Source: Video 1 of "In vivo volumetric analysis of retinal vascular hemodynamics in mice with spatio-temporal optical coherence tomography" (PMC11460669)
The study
The authors build a fast near-infrared, label-free volumetric imaging system (STOC-T, a full-field form of OCT) for the eye of living, isoflurane-anaesthetised mice, and use it to study blood vessel dynamics at different depths of the retina and choroid.

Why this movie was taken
It shows one albino (BALB/c) mouse at three depths. Left: orthogonal cross-sections of the volume, with coloured lines marking the depths (blue, nerve fiber layer; red, outer plexiform layer; orange, choroid). Middle: face-on images of these layers, grey level being OCT amplitude (linear, arbitrary units). Right (absent in the first frame, present in the last): the same layers after Gaussian filtering, amplitude squaring and subtraction of the temporal mean, so mid-grey is no change, white above and black below the mean. Printed clock 0 to 3.0058 s, volumes 1 to 340, about 8.9 ms apart. The scale bar length is not given for the movie (100 µm in the related figure).

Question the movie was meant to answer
Does the signal in vessels of each layer change over time, and how is any change distributed in space and between layers?

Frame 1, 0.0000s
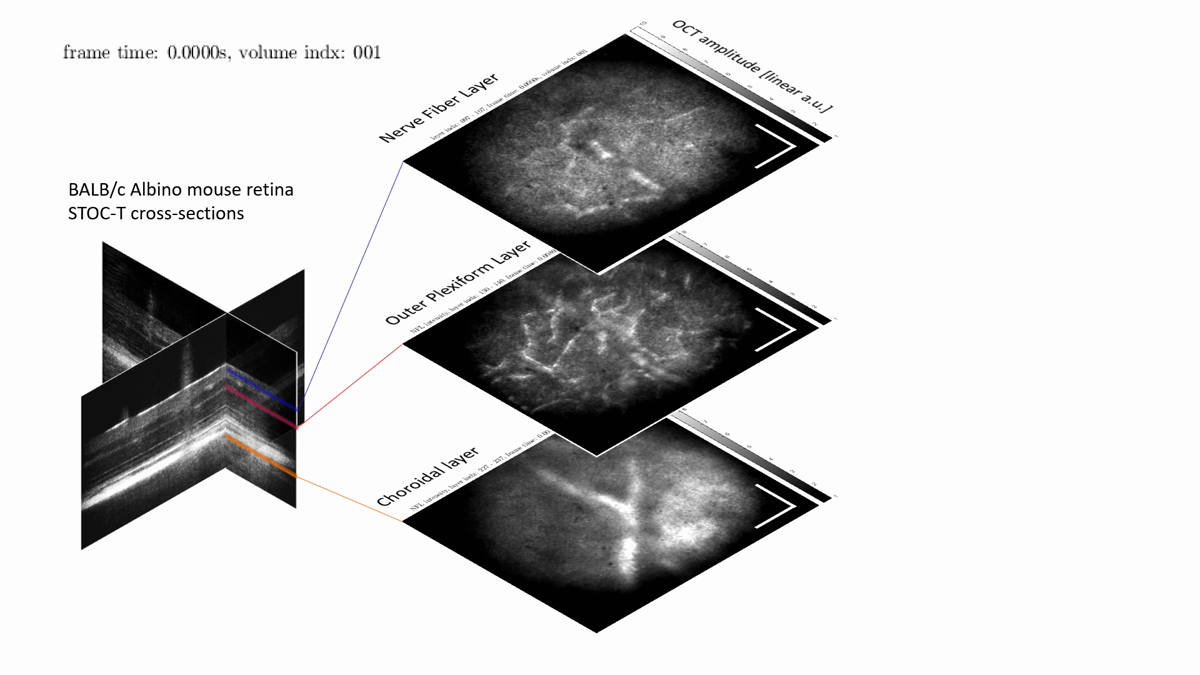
The mouse retina is fed by two circulations. Vessels from the central retinal artery run in the nerve fiber layer beside ganglion cell axons, then dive to capillary beds, the deepest lying in the outer plexiform layer, where photoreceptors synapse onto bipolar and horizontal cells. Behind the retinal pigment epithelium, the choroid, fed by ciliary arteries, carries much faster flow and supplies the photoreceptors. Each heartbeat sends a pressure wave into both beds, changing flow and vessel calibre. Under isoflurane, mouse hearts usually beat several times a second, so volumes every 8.9 ms should sample each beat many times and allow timing to be compared between layers.

In this volume the retina's laminae are intact in cross-section. The nerve fiber layer shows short, bright vessel-like segments in grainy tissue; the outer plexiform layer holds a mesh of thin, branching vessels, consistent with the deep capillary plexus; and the choroid contains wide vessels meeting in a Y. The contrast is backscatter, probably largely from red cells inside the vessels. Without melanin, the albino eye lets more light reach the choroid. One instant cannot reveal pulsation, flow direction, or which vessels are arteries or veins, and amplitude is not itself a measure of flow speed.

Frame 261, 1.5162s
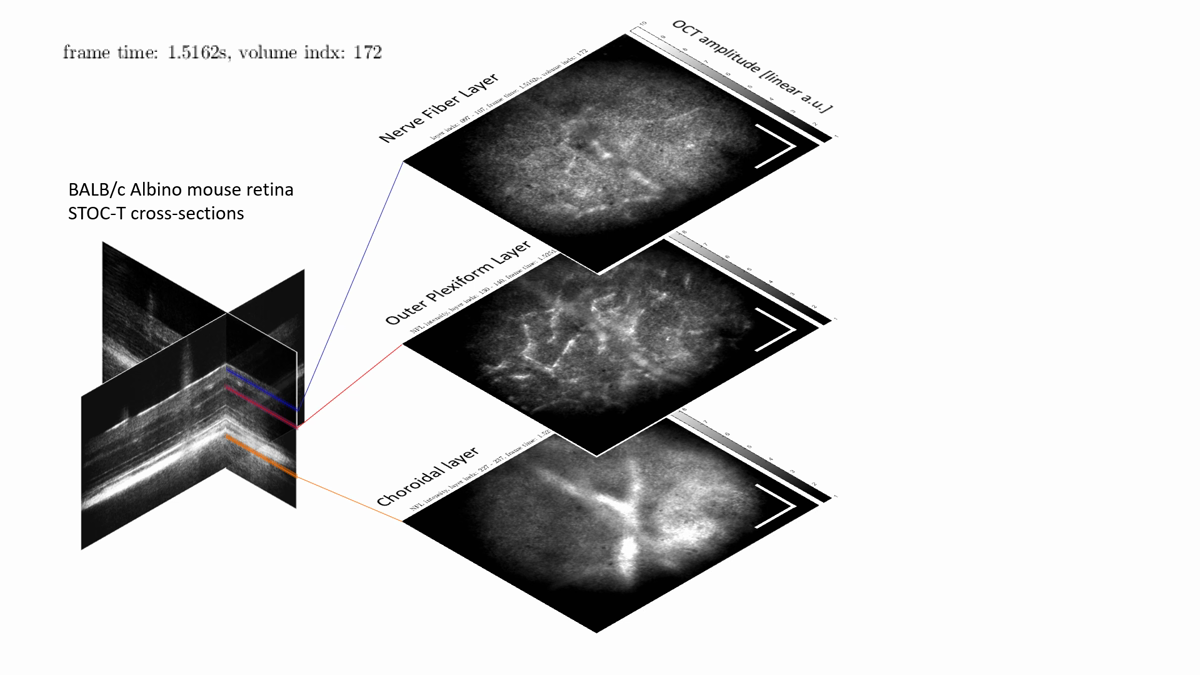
Both vascular beds pulse at the heartbeat while their architecture holds. Over 1.5 s the large nerve fiber layer vessels dim and recover nine times, about every 0.166 s, or close to 360 beats per minute. This lies within the spread reported for anaesthetised mice, below the roughly 500 reported under isoflurane (PMC13104790). The vessel segments are fainter at 1.52 s than at the start only because these instants fall at different phases of a beat, so perfusion is not lost. The vessels keep their layout, and surrounding tissue in the nerve fiber layer hardly changes at this rhythm, so whole-eye motion cannot explain it.

The choroidal Y pulses as clearly, by roughly a tenth of its signal, but in opposition: its arms are brightest when the superficial vessels are faintest, within about 10 ms. The capillary mesh varies mainly in patches along its branches.

Faster red cells probably blur the interference in systole and lower the superficial signal, as fringe washout does in human retinal vessels (PMC11160951), so a dimmer vessel need not hold less blood. The opposite choroidal swing cannot have the same simple cause if both beds fill almost together. Fast flow may also throw light to false depths. Breathing and speckle add slower or irregular changes.

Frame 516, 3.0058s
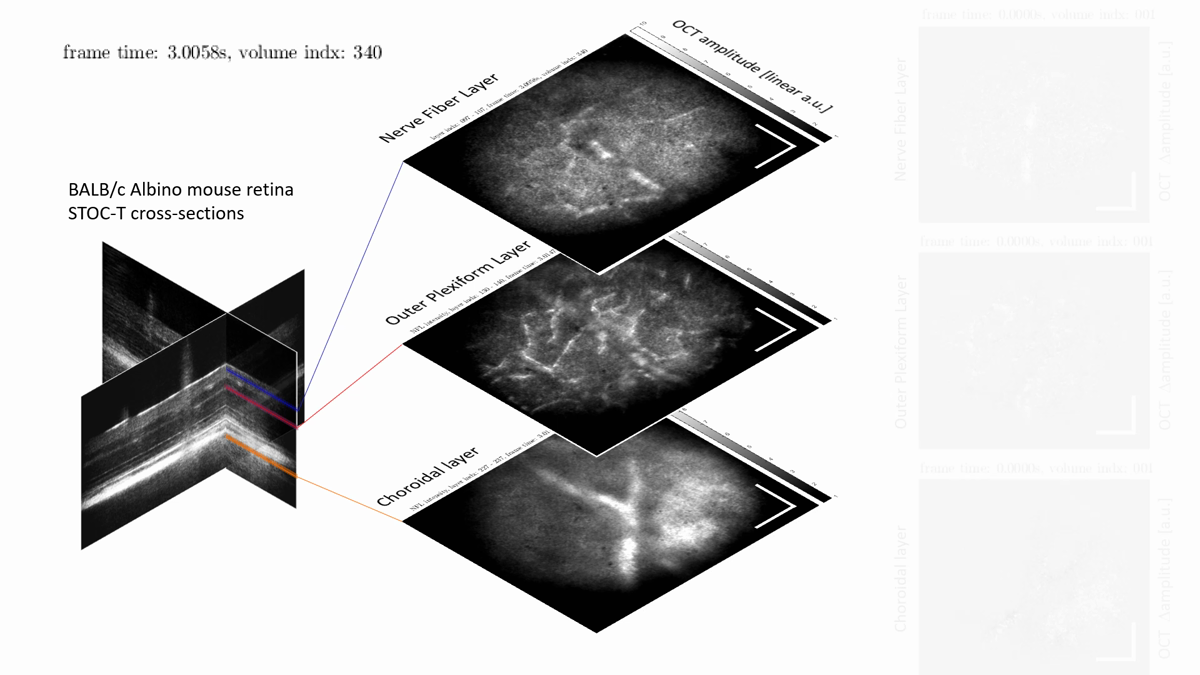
The heartbeat continues through the second half of the recording, with nine more dips in the nerve fiber layer vessels at nearly the same interval. The partial brightening near 2.27 s, the fading after it and the bright state at 3.01 s are phases of this pulse, so vessel signal is changing reversibly on fixed vessels. The timing of the dips varies by only about 10 ms from beat to beat, which suits a steady heart under anaesthesia.

The choroidal arms again peak at each superficial dip. The choroid therefore does not lack pulsatile contrast; its change relative to its own brightness is similar to that of the superficial vessels. A near-perfect opposition over 18 beats is more likely to be two optical responses to one pulse than a pressure wave arriving half a beat late in one bed.

The outer plexiform mesh still varies mainly in patches. Resistance upstream may damp its pulse, although pulsatile flow has been measured in mouse retinal capillaries (PMC6516827), so a weak signal here does not show steady flow. The mean-subtracted maps are only fading in and carry the time stamp 0.0000 s.

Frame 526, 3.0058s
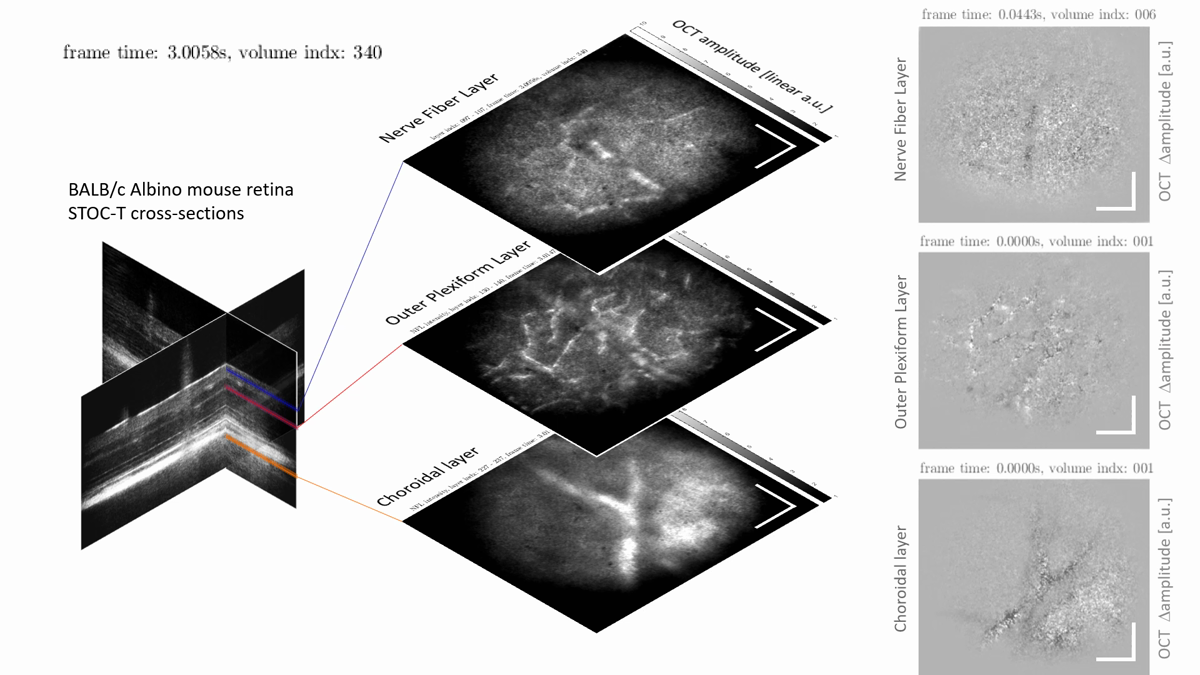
The larger superficial vessels lose backscatter quickly, within a fraction of a heartbeat. The mean-subtracted nerve fiber layer map shows its central vessel above the mean at 0.018 s and below it by 0.044 s. A switch this fast, confined to a vessel, is the falling limb of the first of the beats seen in the raw layers. Accelerating red cells probably blur the interference and lower the amplitude, so it need not mean less blood. The surrounding tissue is also grainy, with values above and below the mean, so speckle contributes.

The deeper maps still show only 0.0000 s. The capillary plexus there deviates in mixed patches along its branches, while the choroidal vessels lie mostly below the mean beside brighter tissue on one side. Dark choroidal vessels at 0 s pair with superficial vessels still above their mean at 0.018 s, which fits the opposition of the two beds in the raw images. Squaring emphasises strong reflectors, so the size of these deviations should not be compared between layers.

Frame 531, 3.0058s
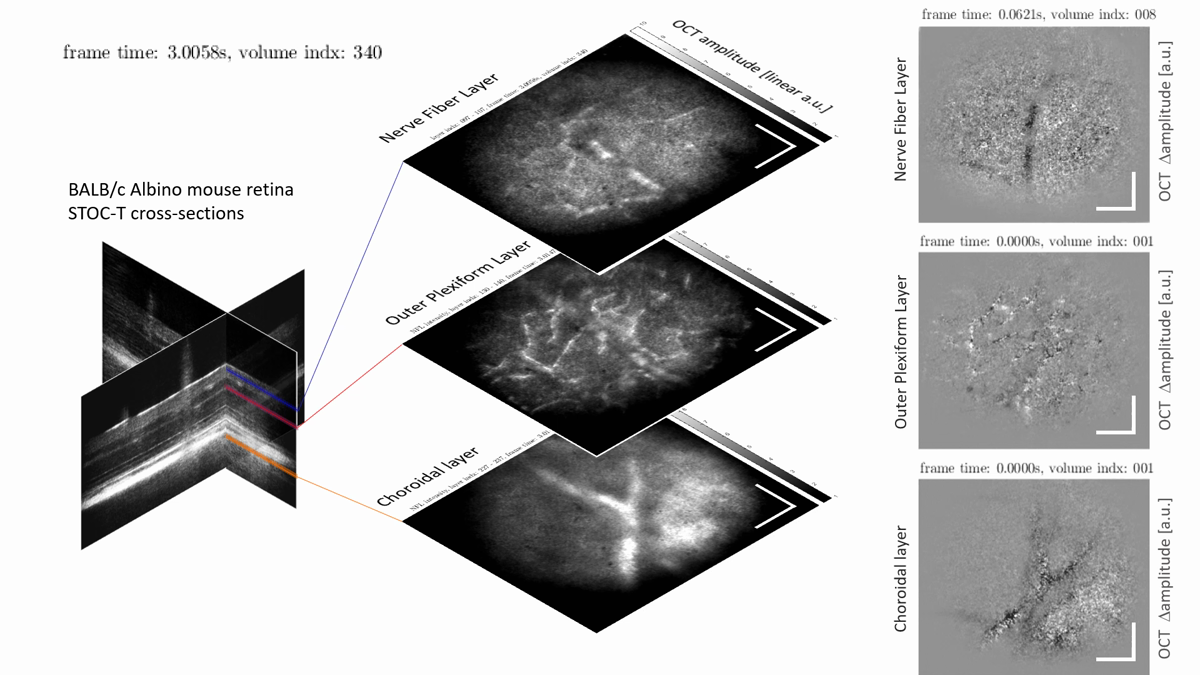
The large nerve fiber layer vessel reaches the bottom of its beat, and the loss now runs along nearly its whole visible length. Its mean-subtracted signal, already below average at 0.044 s, is a darker and more continuous line at 0.062 s, while the tissue beside it remains a mix of values above and below the mean. In the raw layer the same dip bottoms out at about 0.06 s and recovers within the beat. A dip held along one vessel is hard to explain by random speckle, and bulk eye motion should also affect the neighbouring tissue. It fits a pressure pulse that speeds up red cells along the segment almost together, so that their faster motion probably blurs the interference.

Some of the darkening is the maps still fading in, since the deeper layers gain contrast too while their patterns stay fixed at 0.0000 s. In the simultaneous raw layers, however, the choroidal arms peak at this same moment, so light is gained at depth as it is lost from the superficial vessel. The signal is smooth over a few tens of milliseconds, so the travel of the pressure wave along the vessel cannot be followed.

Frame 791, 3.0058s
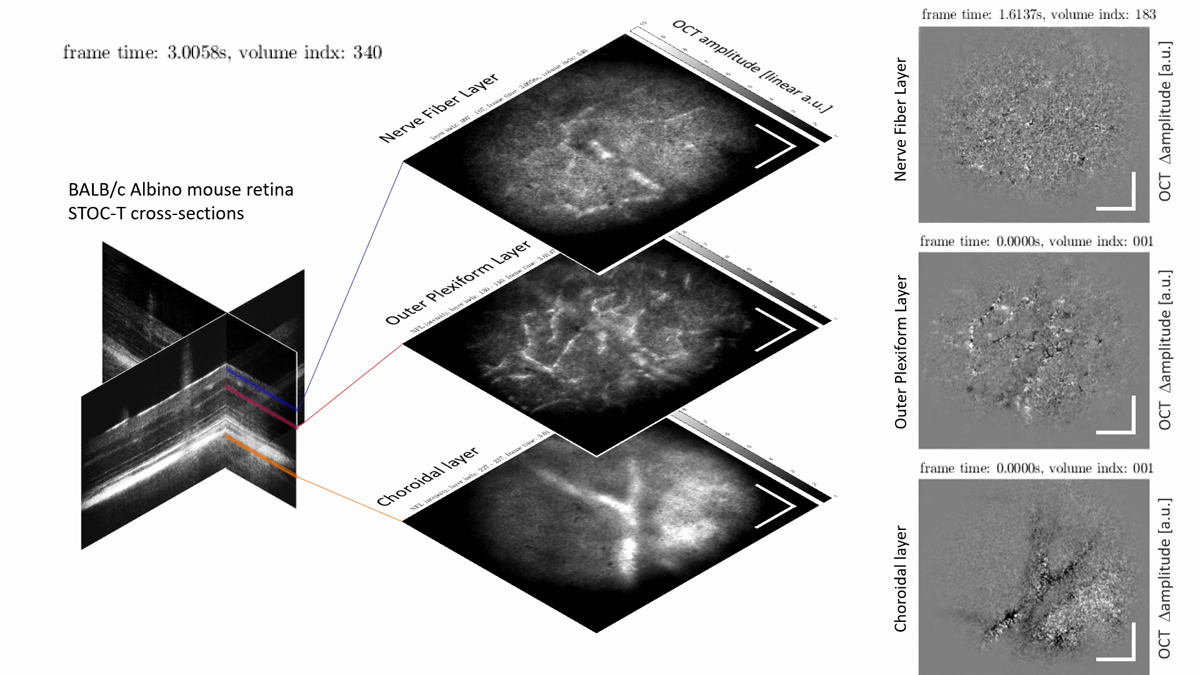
The superficial retinal vessels swing above and below their mean once per heartbeat, ten dips between 0.062 and 1.61 s. In the nerve fiber layer map the central vessel is below its mean at 0.062 s, strongly above at 0.319 s, below at 0.585 s and moderately above at 0.842 s. These are samples from a beat lasting about 0.166 s. The oblique vessel beside it changes in step, within a few milliseconds, while the tissue between has hardly any rhythm. Vessels moving together point to a shared upstream drive: red cells probably speed up and blur the interference in systole, then slow and regain signal in diastole.

The vessels deviate only weakly at 1.10 and 1.36 s and almost vanish into the grain near 1.61 s, because these instants fall as the signal crosses its mean. Between them the vessels still swing fully, so the pulse is not weakening there.

A small patch beside the central vessel swings in the opposite direction on every beat. It lies over the fork of the choroidal Y, so it is probably light from fast choroidal blood appearing at a false depth rather than a retinal vessel with a delayed pulse. The deeper maps remain at 0.0000 s.

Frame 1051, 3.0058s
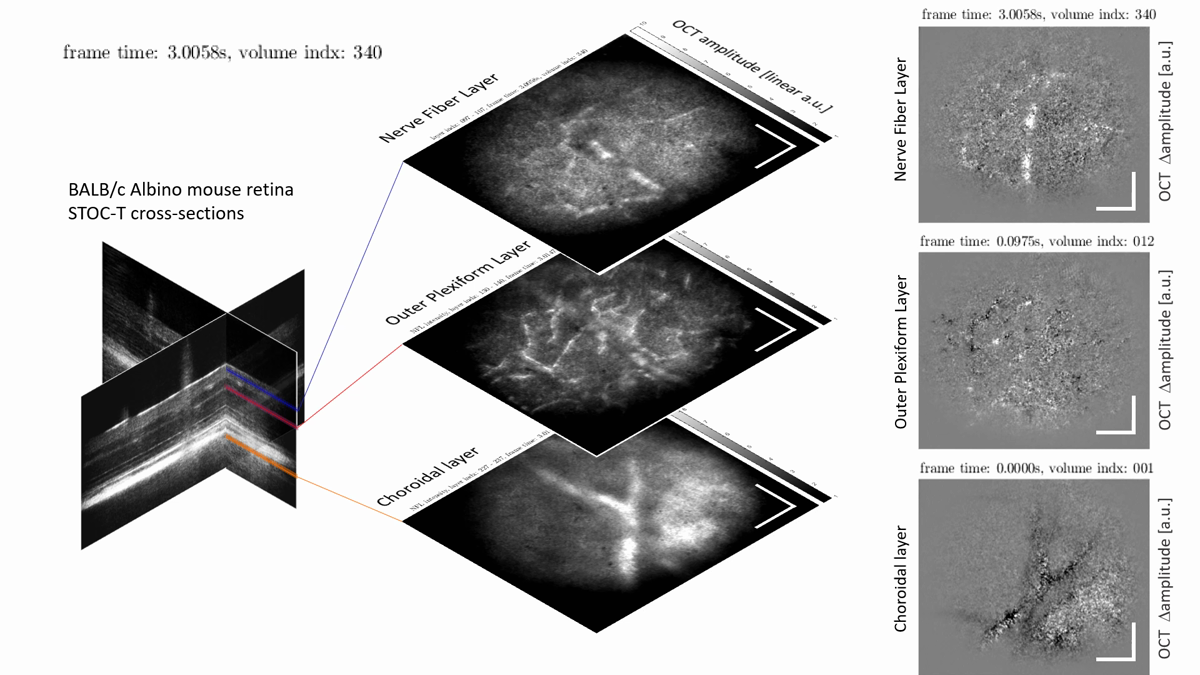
The superficial retinal vessels keep pulsing to the end of the recording, with eight more dips after 1.61 s. The central vessel appears weak until about 2.10 s only at instants when it crosses its mean; between them it swings on every beat. It is clearly below at 2.36 s, above at 2.62 s, below at 2.87 s and strongly above at 3.01 s. Its bright phases are generally lower in this half, apart from the last, while its dark phases stay as deep. The oblique vessel keeps the rhythm but spends more of each beat below its mean. That slow sinking need not mean slower or weaker flow, as a drift in illumination would do the same.

The deep capillaries now change too. By 0.098 s in the outer plexiform map, part of an arc of capillaries at one edge has gone from mostly above to below its mean, while other patches brighten or fade. The plexus therefore does not switch as a unit. Uneven red-cell traffic or speckle could explain this, but not the passage of single cells: mouse retinal capillaries carry about 100 red cells per second (PMC8842443), too fast for signals sampled every 8.9 ms and smoothed over tens of milliseconds. The choroid map remains at 0.0000 s.

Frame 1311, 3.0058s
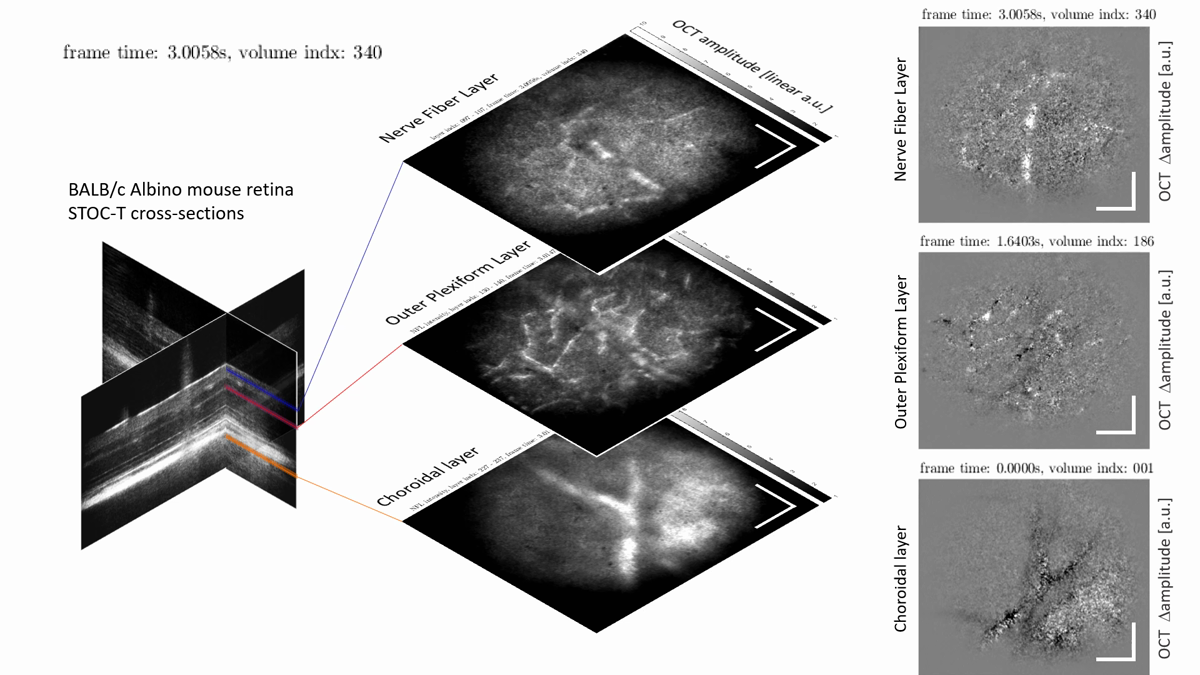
The outer plexiform layer carries two kinds of change: capillaries fluctuating segment by segment, and a band across its centre that pulses with the heart. In the map, the arc of capillaries near one edge carries a bright patch at 0.355 s, is mostly below its mean at 0.869 s, and holds strong bright spots beside a dark stretch at 1.126 s. By 1.640 s a different part of it is bright. The arc changes at many rates, with only a weak heartbeat component. In capillaries generally, red cells pass almost in single file with uneven traffic, so slow variation in that traffic probably gives each segment its own signal, though speckle contributes.

The central brightening at 1.383 s and darkening by 1.640 s belong to the band, which rises and falls on every beat, nine times in this interval, opposite to the large superficial vessels. Its outline follows the stem and lower limb of the choroidal Y rather than the capillary mesh. It is therefore probably light from fast blood in the choroid, displaced in apparent depth, and not capillary flow. A spot beneath the lower end of the superficial vessel pulses instead in step with that vessel, as its light reaching this depth would. The choroid map still shows 0.0000 s.

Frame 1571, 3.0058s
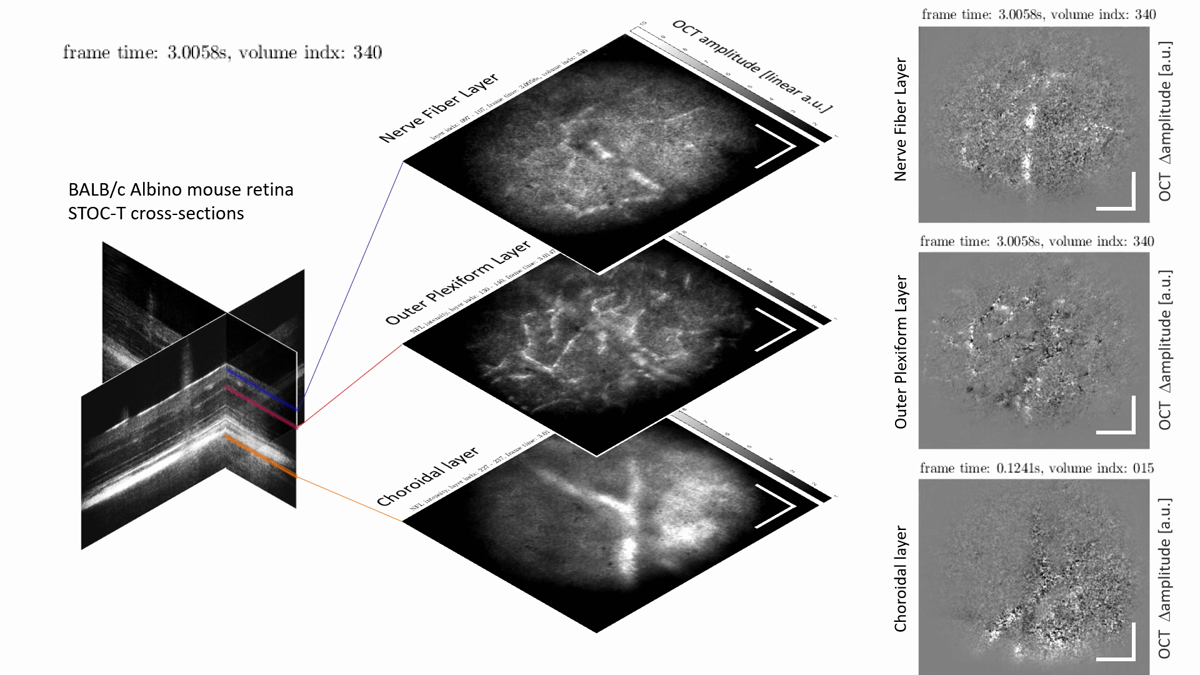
The choroidal circulation passes through most of a heartbeat in its first 0.124 s. In its map, the Y-shaped vessels are mostly below their mean at 0 s, rise clearly above it by about 0.075 s, and are falling back through a mixed state at 0.124 s. Tissue on one side of the Y, bright at 0 s, darkens as the vessels brighten and turns grainy. The vessels peak just as the superficial retinal vessel dips. Much of the change has the outline of superficial vessels, in step with the arms: it follows the path of the central and oblique vessels, not only the choroidal Y. Part of this pulse is therefore probably optical, from light smeared downward by fast superficial blood or from a changing shadow beneath it.

The deep capillaries stay patchy to the end. A short branch inside the arc is below its mean at 2.39 and 2.91 s, and at 2.91 s part of the neighbouring arc is bright, which again suggests uneven red-cell traffic. The central band continues its beats, opposite to the superficial vessels. At 3.006 s the two retinal maps share a time: the superficial vessel is strongly bright along its length, but the plexus is mixed. A bright patch beneath that vessel's end has pulsed in step with it, so it is probably the vessel's own light rather than capillary flow.

